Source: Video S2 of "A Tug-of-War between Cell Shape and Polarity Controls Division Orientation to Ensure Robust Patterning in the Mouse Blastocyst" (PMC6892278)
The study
The authors film live mouse embryos before implantation, measure the shape, volume, lineage and divisions of every cell, and ask what sets the orientation of cell division.

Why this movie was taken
It shows the output of their image-processing pipeline on an unmanipulated embryo. Transgenic embryos with a nuclear marker (H2B-mCherry) and a fluorescent membrane marker were imaged whole on an inverted light-sheet microscope, with z-planes 1 µm apart, every 10 min. Recordings in this dataset begin at the 4- or 8-cell stage. Nuclei were tracked and used to start the segmentation of each cell's membrane. What is seen is therefore not raw fluorescence: each coloured body is one computer-segmented cell, and the colours are labels, not signal levels. Whether a colour is kept through division is not stated. A cell whose segmentation failed is drawn as a small square at its nucleus. Single panel; the clock is hh:mm, from 00:00 to 27:20. The scale bar length is not stated for this movie.

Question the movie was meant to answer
How do the number, shape, size and arrangement of cells change over time in an undisturbed embryo, and when do cells divide?

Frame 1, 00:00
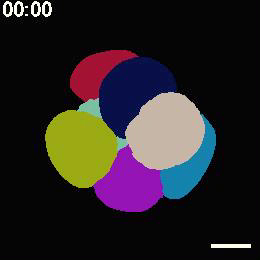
The preimplantation mouse embryo is a small cluster of blastomeres that cleave without overall growth, so each division partitions existing cytoplasm into smaller cells. From other work, 8-cell blastomeres compact: E-cadherin contacts expand while actomyosin contractility at the free surface pulls the cells together, and each cell acquires an apical domain facing outward. The next divisions, at 8–16 and 16–32 cells, place some daughters inside, where they tend to become inner cell mass, while outer polarised cells tend toward trophectoderm. Division orientation therefore matters, and cell shape, apical polarity and neighbour contacts are all candidate cues. The tracked nuclei and segmented membranes let each cell's shape and timing be followed through these rounds.

At the start, seven blastomeres are visible, one of them mostly buried behind its neighbours, so this is probably an 8-cell embryo with the eighth cell hidden on the far side. The cells look similar in size and bulge individually, leaving deep clefts in the embryo's outline. Cortical tension at each free surface still seems to outweigh spreading along contacts, which suggests that compaction has not happened or has barely begun. No cell is visibly dividing, and one still frame cannot show where each is in its cycle.

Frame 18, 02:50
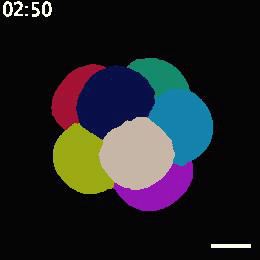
The blastomeres stay in interphase or at least undivided, and over nearly three hours they shift position together without any cell splitting. An eighth blastomere comes into view on the far side while the deep one seen earlier is covered. At 00:10 slivers of both show at once with different labels, so the embryo has eight cells, as suggested.

The outer cells move round in the same sense and the front cells slide across, mostly in the first hour and slowly afterwards. This looks more like the whole embryo rolling, probably passively, than cells migrating past each other, although the front cell settling over the central gap could include some local repacking. In other work about half of embryos drift and rotate during live imaging (PMC6340703).

Each cell still bulges and clefts remain deep, so free-surface tension has not yet given way to strong contact spreading. The convexity of the outline is the same as at the start. In other work, compaction develops over hours within the 8-cell stage, as contact angles widen from about 87° to 147° (PMC8096435), so this pause is expected.

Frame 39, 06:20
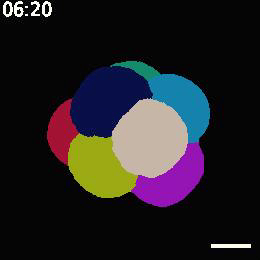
The embryo remains in its long 8-cell interphase. The same seven blastomeres stay in view, none divides, and more than six hours have now passed without cytokinesis. At this stage cells are known to build adhesion and polarity before the next cleavage.

The cells hold nearly still for about two hours, then the embryo turns, mostly between 05:10 and 05:40. The outer cells shift around the cluster in one sense and largely keep their neighbours, while the far-side cells become more covered on one flank and more exposed on the other. This supports whole-embryo rolling, probably passive, over cells crawling past each other.

The cluster also draws in: its projected area falls by about 6% and its outline becomes slightly more convex. Most of this happens while the cells are nearly still, so it may be early compaction and not only a change of view. The border between the two nearest cells lengthens only slightly, by about a tenth. Free surfaces still bulge and clefts persist, so compaction is at most beginning.

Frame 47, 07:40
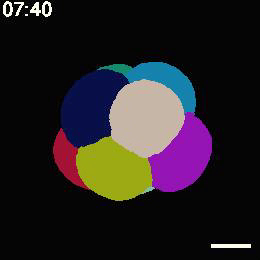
The embryo remains undivided at the 8-cell stage, and its blastomeres may be starting to press together more closely. From about 06:50 a sliver of another blastomere emerges between two front cells, so all eight labels show together again. It carries the label of the deep cell that was covered in the first minutes, so it is that far-side cell turning back into view, not a new daughter.

The outer cells continue round in one sense with most neighbours kept, while the nearest cell shifts over a blastomere behind it. A gradual roll and tilt of the whole cluster explains most of this.

The nearest cell's edges against two neighbours become straighter, meeting at a corner, and the border between those neighbours lengthens. Such flattening is what adhesion and falling contact tension would produce in early compaction, but the turn also changes which surfaces overlap in view. The embryo's projected area is now about a tenth below its starting value and its outline slightly more convex, which fits some drawing together. Free surfaces still bulge and clefts persist, so compaction is at most partial.

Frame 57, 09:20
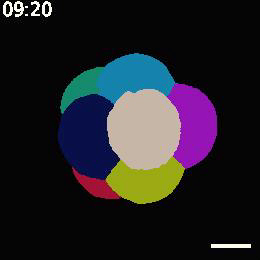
The embryo is still in its 8-cell interphase, now more than nine hours into the recording, and no blastomere divides. All the outer cells continue round the nearest cell in the same sense and keep their order, at a fairly steady pace. The cluster also tilts: the nearest cell comes to cover more of the neighbour on one flank, while two cells opposite become more exposed. The eighth cell's sliver is covered again by 08:00. Such coordinated movement again fits a rigid roll, probably passive, better than cells changing places.

The straight edges and corner on the nearest cell at 07:40 have given way to a rounder outline, so that flattening was probably largely a matter of viewing angle. However, the outline of the whole embryo stays as convex as at 07:40, and its projected area stays nearly a tenth below the starting value, throughout the turn. That favours a modest, lasting tightening of the cluster. Free surfaces still bulge and clefts remain, so cortical tension and adhesion have at most partly compacted the embryo.

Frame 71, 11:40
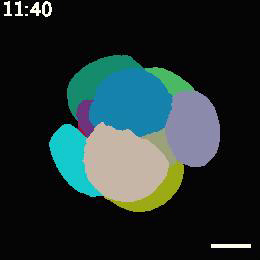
The embryo's first cleavages of the recording now begin, with at least two blastomeres apparently dividing between 11:20 and 11:40 after more than eleven hours undivided. This is long: in another study, wild-type embryos spent about 7 hours between the third and fourth cleavage waves (PMC8096435). Two outer cells flanking the nearest cell lose their labels, one leaving a gap at 11:30, and newly labelled bodies occupy each place, apparently two per mother.

A third division is likely at the back. The eighth cell probably shows as a sliver at 11:10–11:20, and by 11:40 a body with a different label occupies that place, probably its daughter. The other visible blastomeres keep their labels, so entry into mitosis is close but not fully synchronous.

One mother protrudes more strongly at 11:20, consistent with mitotic rounding, though not proof of it. Each presumed pair has one exposed and one largely covered daughter; this view cannot show whether the covered ones are truly internal.

The nearest cell and its neighbour shift and change shape abruptly, probably partly as dividing neighbours rearrange contacts. Before that, the embryo turned one way until about 10:30, then back, supporting passive rocking. Clefts deepen again during these divisions.

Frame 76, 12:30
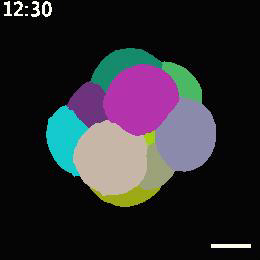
A third visible division follows about half an hour after the first ones. One of the two large front blastomeres keeps its label through 12:00, then by 12:10 is replaced by a newly labelled front cell, with a sliver of another new body just beneath it. These are probably sisters. The front one covers nearly the mother's whole visible area, so the division probably ran largely along the line of sight, with one daughter facing out and the other deep. Whether the deep cell is truly internal or reaches the far surface cannot be seen.

The other front blastomere is still undivided. It is broad and angular until 12:10, then becomes smaller in view and nearly circular by 12:30. This could be mitotic rounding, in which rising cortical tension pulls a cell off its neighbours, or simply relaxation after its neighbour's division. Its label will show which if it soon splits.

A cell from the earlier divisions emerges into the cleft beside these two, partly filling it. That is local repacking, not clear compaction, since free surfaces still bulge.

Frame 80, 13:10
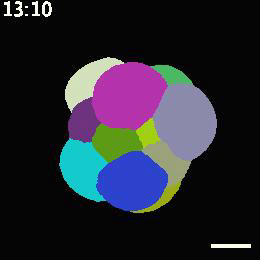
The remaining front blastomere divides between 12:50 and 13:00: two newly labelled bodies replace it, one a broad cell facing outward and the other wedged toward the middle of the cluster. This supports mitotic rounding as the explanation for its circular outline at 12:30, though it looked more angular again just before splitting. The sisters lie partly side by side, unlike the previous pair, and the inner-lying one becomes more exposed by 13:10 as its sister shifts outward.

A blastomere at the back is relabelled earlier, at 12:40, as a rounded, bulging cell. It has probably divided too, with its sister hidden. It then settles against its neighbours, partly through a gentle roll of the cluster and perhaps through contacts spreading again after mitosis.

The small cell from the 12:10 division shows a slightly larger face among its neighbours, so it may not be fully internal. In other work, cells with little free surface can later internalise.

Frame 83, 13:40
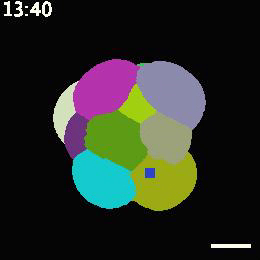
The embryo pauses between divisions while its new daughters settle: every label seen at 13:10 persists and none splits. One front blastomere is reduced to its nuclear marker from 13:20. Its tracked nucleus shows that the cell is still there, and only its membrane outline has failed. The sudden exposure of cells behind it is therefore not real movement, and their true free surfaces cannot be judged.

The small central cell steadily gains exposed face, widening into a wedge as the two large outer cells beside it separate and their border in view roughly halves. This gap lies away from the missing body, so the gain is not an artefact of its loss. It strengthens the case that the small cell is not fully internal, perhaps through contacts adjusting after division, although tilting also contributes. The outer cells turn together in one sense, largely keeping their order, and a back cell becomes covered, which again fits passive rolling. Clefts persist, without clear compaction.

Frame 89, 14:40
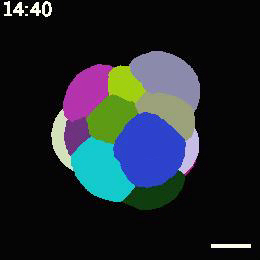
Another blastomere divides between 13:50 and 14:00, about two and a half hours after the first divisions. A large bulging cell is replaced by two new labels, one at the embryo's margin and the other wedged behind its neighbours. It was probably a late 8-cell-stage mother, since a new daughter could hardly redivide so soon. At 14:10, when the overlying cell is again reduced to its nuclear marker, the presumed sisters lie side by side and both reach the embryo's outline, so neither looks fully internal. A sliver of another cell also appears beside them, perhaps previously hidden.

The small wedge-shaped cell gains face until about 14:10 and reaches the outline between its two large neighbours by 14:20, so it is an outer cell now, although its face then shrinks by about a quarter. Tilting, which also covers the back cell, probably contributes alongside contact rearrangement.

The recovered front cell is small and polygonal at 14:00–14:30, then suddenly broad and round at 14:40, covering more of its neighbours. Its face was already large before its segmentation failed, so the small outline was probably incomplete and the jump its recovery, not growth or mitotic rounding.

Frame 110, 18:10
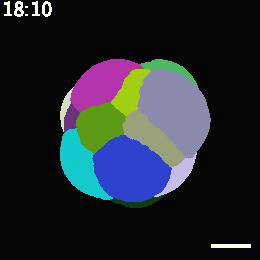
The embryo appears to be in the interphase that follows the 8–16-cell divisions: no visible label splits in three and a half hours, and the cells settle into fuller contact. The large front cell that looked round at 14:40 keeps its label and nearly its size while its edges turn angular, which argues against mitotic rounding then.

The cluster rolls steadily, covering the cell at one end and, from about 17:00, exposing another at the opposite end. The emerging cell carries the label of the back cell that was covered by about 13:50, so it is that cell turning back into view, not a birth.

The cleft beside the strip-like cell between two large outer cells shallows, and the embryo's outline becomes the most convex so far. That strip narrows slightly, and from about 17:00 one large neighbour increasingly meets another cell at its end, cutting it off from the outline. Spreading contacts and contractile tension, as in compaction, could draw the neighbours together over it, perhaps starting its internalisation. Because its face shrinks by less than a tenth and the roll also changes the view, this is only suggestive, and the cell remains exposed.

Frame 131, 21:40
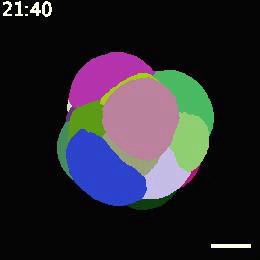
The embryo now enters its next round of cleavage, from 16 toward 32 cells, about nine and a half hours after the previous round began. Until 20:50 no visible cell splits, and the cluster mainly rolls. Between 20:50 and 21:00 an outer cell at the margin is replaced by two newly labelled bodies, probably sisters.

The large front cell rounds up gradually from about 20:20, its elongated face becoming much more compact by 21:10, as expected of mitotic rounding. By 21:20 two new labels occupy its region. The one facing the viewer starts small and round and enlarges by about half by 21:40, probably respreading after mitosis; the other lies at the margin. Both have exposed surfaces, so if they are sisters, neither is fully internal.

One presumed daughter of the first pair is seen only while the neighbouring front cell is reduced to its nuclear marker, so its true exposure is unknown. That neighbour returns elongated but undivided.

The strip-like cell's larger face at 21:00 is partly due to the missing body. As the new front daughter spreads it is reduced to a narrow wedge, still exposed. Clefts deepen around these divisions and begin to fill again by 21:40, probably as mitosis loosens contacts that then spread.

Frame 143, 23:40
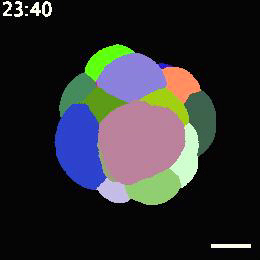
The 16–32-cell cleavage round continues, with several outer cells dividing within about an hour of one another. By 22:40 a large bulging cell at the margin is replaced by two newly labelled bodies, and by 22:50 its neighbour along the margin is likewise replaced by two. In both presumed pairs each sister reaches the embryo's outline, so these divisions probably ran largely parallel to the surface, adding outer cells.

Two more divisions are likely but mostly hidden. A small, partly covered cell flanking the first pair loses its label between 22:30 and 22:40, and a single new label shows in its place before being covered. A cell behind the first pair then gives way to two new labels, one on each side of the pair, at 23:30 and 23:40.

The elongated front cell remains undivided, so its shape did not signal imminent cleavage.

The strip-like cell keeps its wedge until about 23:00, then is nearly covered as the two large front cells close together. This would fit internalisation, with neighbours spreading over it. However, the cluster also turns and tilts, exposing a previously thin cell beside the first pair, and part of the change is viewpoint.

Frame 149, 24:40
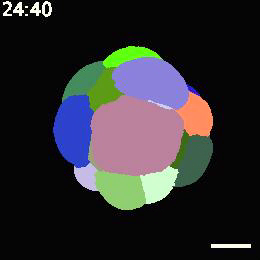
The 16–32-cell round continues with another division, and the neighbours then close over one of the likely daughters. Between 23:40 and 23:50 the wedge-shaped cell between the large front cells and the margin is replaced by two newly labelled bodies, probably sisters. One keeps a narrow exposed face beside the marginal cells. The other shrinks to a thin line by 24:00, as the two large front cells meet along a lengthening, straight border.

At 24:30 the nearest front cell is briefly under-segmented, so the wider exposure of both sisters is not real, but it shows that they extend beneath it. The strip-like cell also appears underneath, which strengthens the view that it is being covered. Two inner-cell candidates are therefore forming, probably as adhesive contacts spread and contractile neighbours close over small free surfaces. Neither is demonstrably internal, since slivers remain.

The outer cells turn in one sense and keep their order, so rolling contributes. No other visible cell divides, and the clefts become somewhat shallower.

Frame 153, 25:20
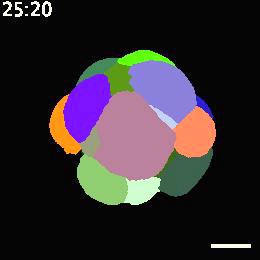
Another outer blastomere divides in the 16–32-cell round. The broad marginal cell is reduced to its nuclear marker at 24:50, and two newly labelled bodies occupy its place by 25:00. The segmentation loss may reflect the rapid shape change of mitosis. One presumed sister faces the viewer and the other lies partly behind it, but both reach the embryo's outline, so this cleavage probably produced two outer cells.

The sliver of a cell between the two large front cells widens steadily into a clear strip. Either the contacts covering it retract or the roll exposes more of it. This weakens the earlier suggestion that it was being internalised, or at least shows that its covering is reversible. A cell beneath the nearest front cell also stays more exposed after the daughters appear, so its gain is not just an artefact of the missing body.

Outer cells again turn together in order. At 25:20 a small marginal cell disappears, leaving a notch; whether it was covered, divided or lost by segmentation is unclear.

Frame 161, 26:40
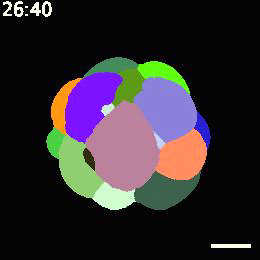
The embryo continues its 16–32-cell round while contacts close over small exposed faces. At 25:30 the notch at the margin is filled again, but by a small cell with a new label. The cell that vanished at 25:20 therefore probably divided, with its other daughter hidden.

Between 26:30 and 26:40 the strip-like cell, mostly covered beside the nearest front cell, finally loses its label, and two newly labelled bodies show along its former place, a small patch and a thin sliver. They are probably sisters lying largely beneath the outer layer. Both show only tiny faces, so they are good inner-cell candidates, though their depth is hidden and the patch might be an incompletely segmented cell.

On the other flank, another cell's sliver disappears by 26:10 as the front cell meets its marginal neighbour. The strip that had widened between the two large front cells shortens to a small triangle as their border lengthens. Much of this happens by 26:30, while the outer cells hardly turn, so contact spreading and contractility are more likely than a turn alone, although a slight tilt cannot be excluded. The outer cells then turn sharply in order at 26:40.

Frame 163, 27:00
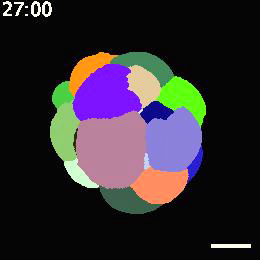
The 16–32-cell round continues with another likely division. A cell wedged between the two large front cells and the marginal cells loses its label by 26:50, and by 27:00 two newly labelled bodies lie side by side in its place. If they are sisters, both have broad exposed faces, so this cleavage probably ran largely parallel to the surface and neither looks internal. At 26:50 a different small body shows in the gap. It is probably a deeper cell briefly uncovered while the dividing cell was unsegmented, though it could be a transient segmentation label.

The presumed sisters from 26:40 become almost hidden. The patch is gone at 26:50, with at most a tiny speck near its former position at 27:00, and the sliver thins to a line. This fits an inner fate, but an incomplete outline for the patch remains possible.

The nearest cell's border with one large neighbour straightens and lengthens by about half, as spreading contacts would. Its border with the other does not lengthen, since one new daughter now sits at its end. The outer cells also turn together in order, by about 50° in twenty minutes, so rolling contributes.

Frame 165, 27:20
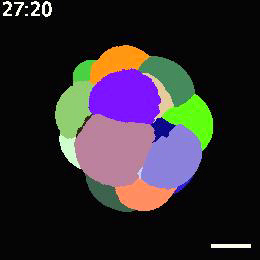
The embryo ends the recording apparently still within its 16–32-cell round. No visible cell loses its label, and the newest cells settle among their neighbours. The exposed faces of the two newly labelled bodies wedged between front and marginal cells do not stay broad. One narrows to a crescent as a large front cell rounds over it, with about half of the loss by 27:10. The other tapers into a smaller wedge. The earlier reading that neither sister looks internal was therefore premature, although neither is fully covered.

Contacts spreading again after mitosis could produce this. However, the outer cells also turn together in order, the back cell is increasingly covered and a marginal cell becomes more exposed, so rolling contributes.

The thin dark inner-cell candidate keeps its sliver, and the small triangle between the front cells shrinks. At least sixteen labels remain visible, but hidden cells prevent a total count. Free surfaces still bulge, without a smooth compacted outline.

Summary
The preimplantation embryo cleaves without overall growth: its projected area stays within about a tenth of its starting value while its cells multiply and shrink. Contractile surface tension and cell adhesion then shape the daughters and their exposure to the outside, as known from other work.

It begins with eight similar, bulging blastomeres, which stay undivided for over eleven hours while the cluster rolls, probably passively, and tightens modestly. The first visible divisions come between 11:20 and 11:40 and the last of that round by 14:00. Many of the daughters become angular or wedge-shaped as they settle between neighbours.

No visible cell then divides until 20:50. The 16–32-cell round is under way by 21:00 and continues to 27:00. Several sister pairs stay exposed, while a few small-faced cells become nearly covered. These are inner-cell candidates, but none is demonstrably internal. At 27:20 at least sixteen labels are visible, and the outline is rounder than at the start but still lobed.

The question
The movie answers this partly. Timing is clearest: a long pause (00:00–11:20), one division round (11:20–14:00), a second pause (14:00–20:50) and a longer round (20:50–27:00). Label replacement marks each division, though pairing sisters is an inference.

Number rises from eight (all labels visible at 00:10) to at least sixteen visible at 27:20. Adding labels that were covered and not replaced would put the total in the low twenties or more, but hidden cells prevent a full count. Arrangement changes from similar rounded cells (00:00, 09:20) to broad outer cells with small cells wedged between them (14:40, 24:40, 27:20).

Size and shape are seen only as projected faces. Volumes, cell depth and division angles need the three-dimensional data, and brief segmentation failures interrupt some cells.

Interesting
1. Small-faced daughters divide later than their presumed sisters. The second round is spread over at least six hours, against about two and a half for the first. In all four presumed pairs where both second-round divisions could be placed, the sister with the smaller exposed face divided later, by about one to five hours. In the extreme pair, born around 11:40, the broad outer cell divides by 21:20 and the strip-like cell only by 26:40. Cycle length may depend on exposure, inherited polarity or size. Confidence is moderate, because pairs are few and inferred, and one division is partly hidden. Volume, apical area and lineage across embryos would test it.

2. Covering of small-faced cells looks reversible. One cell narrows to a line at 24:00, widens by 25:20 and shrinks again by 27:20, partly while the embryo hardly turns. Internalisation may involve fluctuating contacts before commitment. In other work few inside cells arise directly by division at the 16-cell stage, and cell movement adds more (PMC4034423). Confidence is low to moderate, because tilting also changes the view. Measuring exposed area in three dimensions, alongside myosin imaging, would test this.

3. The outline tightens between division rounds and loosens during them. It becomes more convex by 07:40, more lobed at 11:40–14:00, most convex around 18:00–20:30, and somewhat more lobed again in the second round. Repeated loosening at mitosis is therefore likely, yet clefts persist at the end of the 8-cell stage, when contact angles in wild-type embryos elsewhere reach about 147° (PMC8096435). Compaction may be weak or delayed here. The long 8-cell stage, compared with about 7 hours between waves in that study, could reflect culture or imaging conditions. Confidence is low to moderate, since segmentation may distort surfaces. Raw membrane contact angles and unimaged controls would distinguish these.

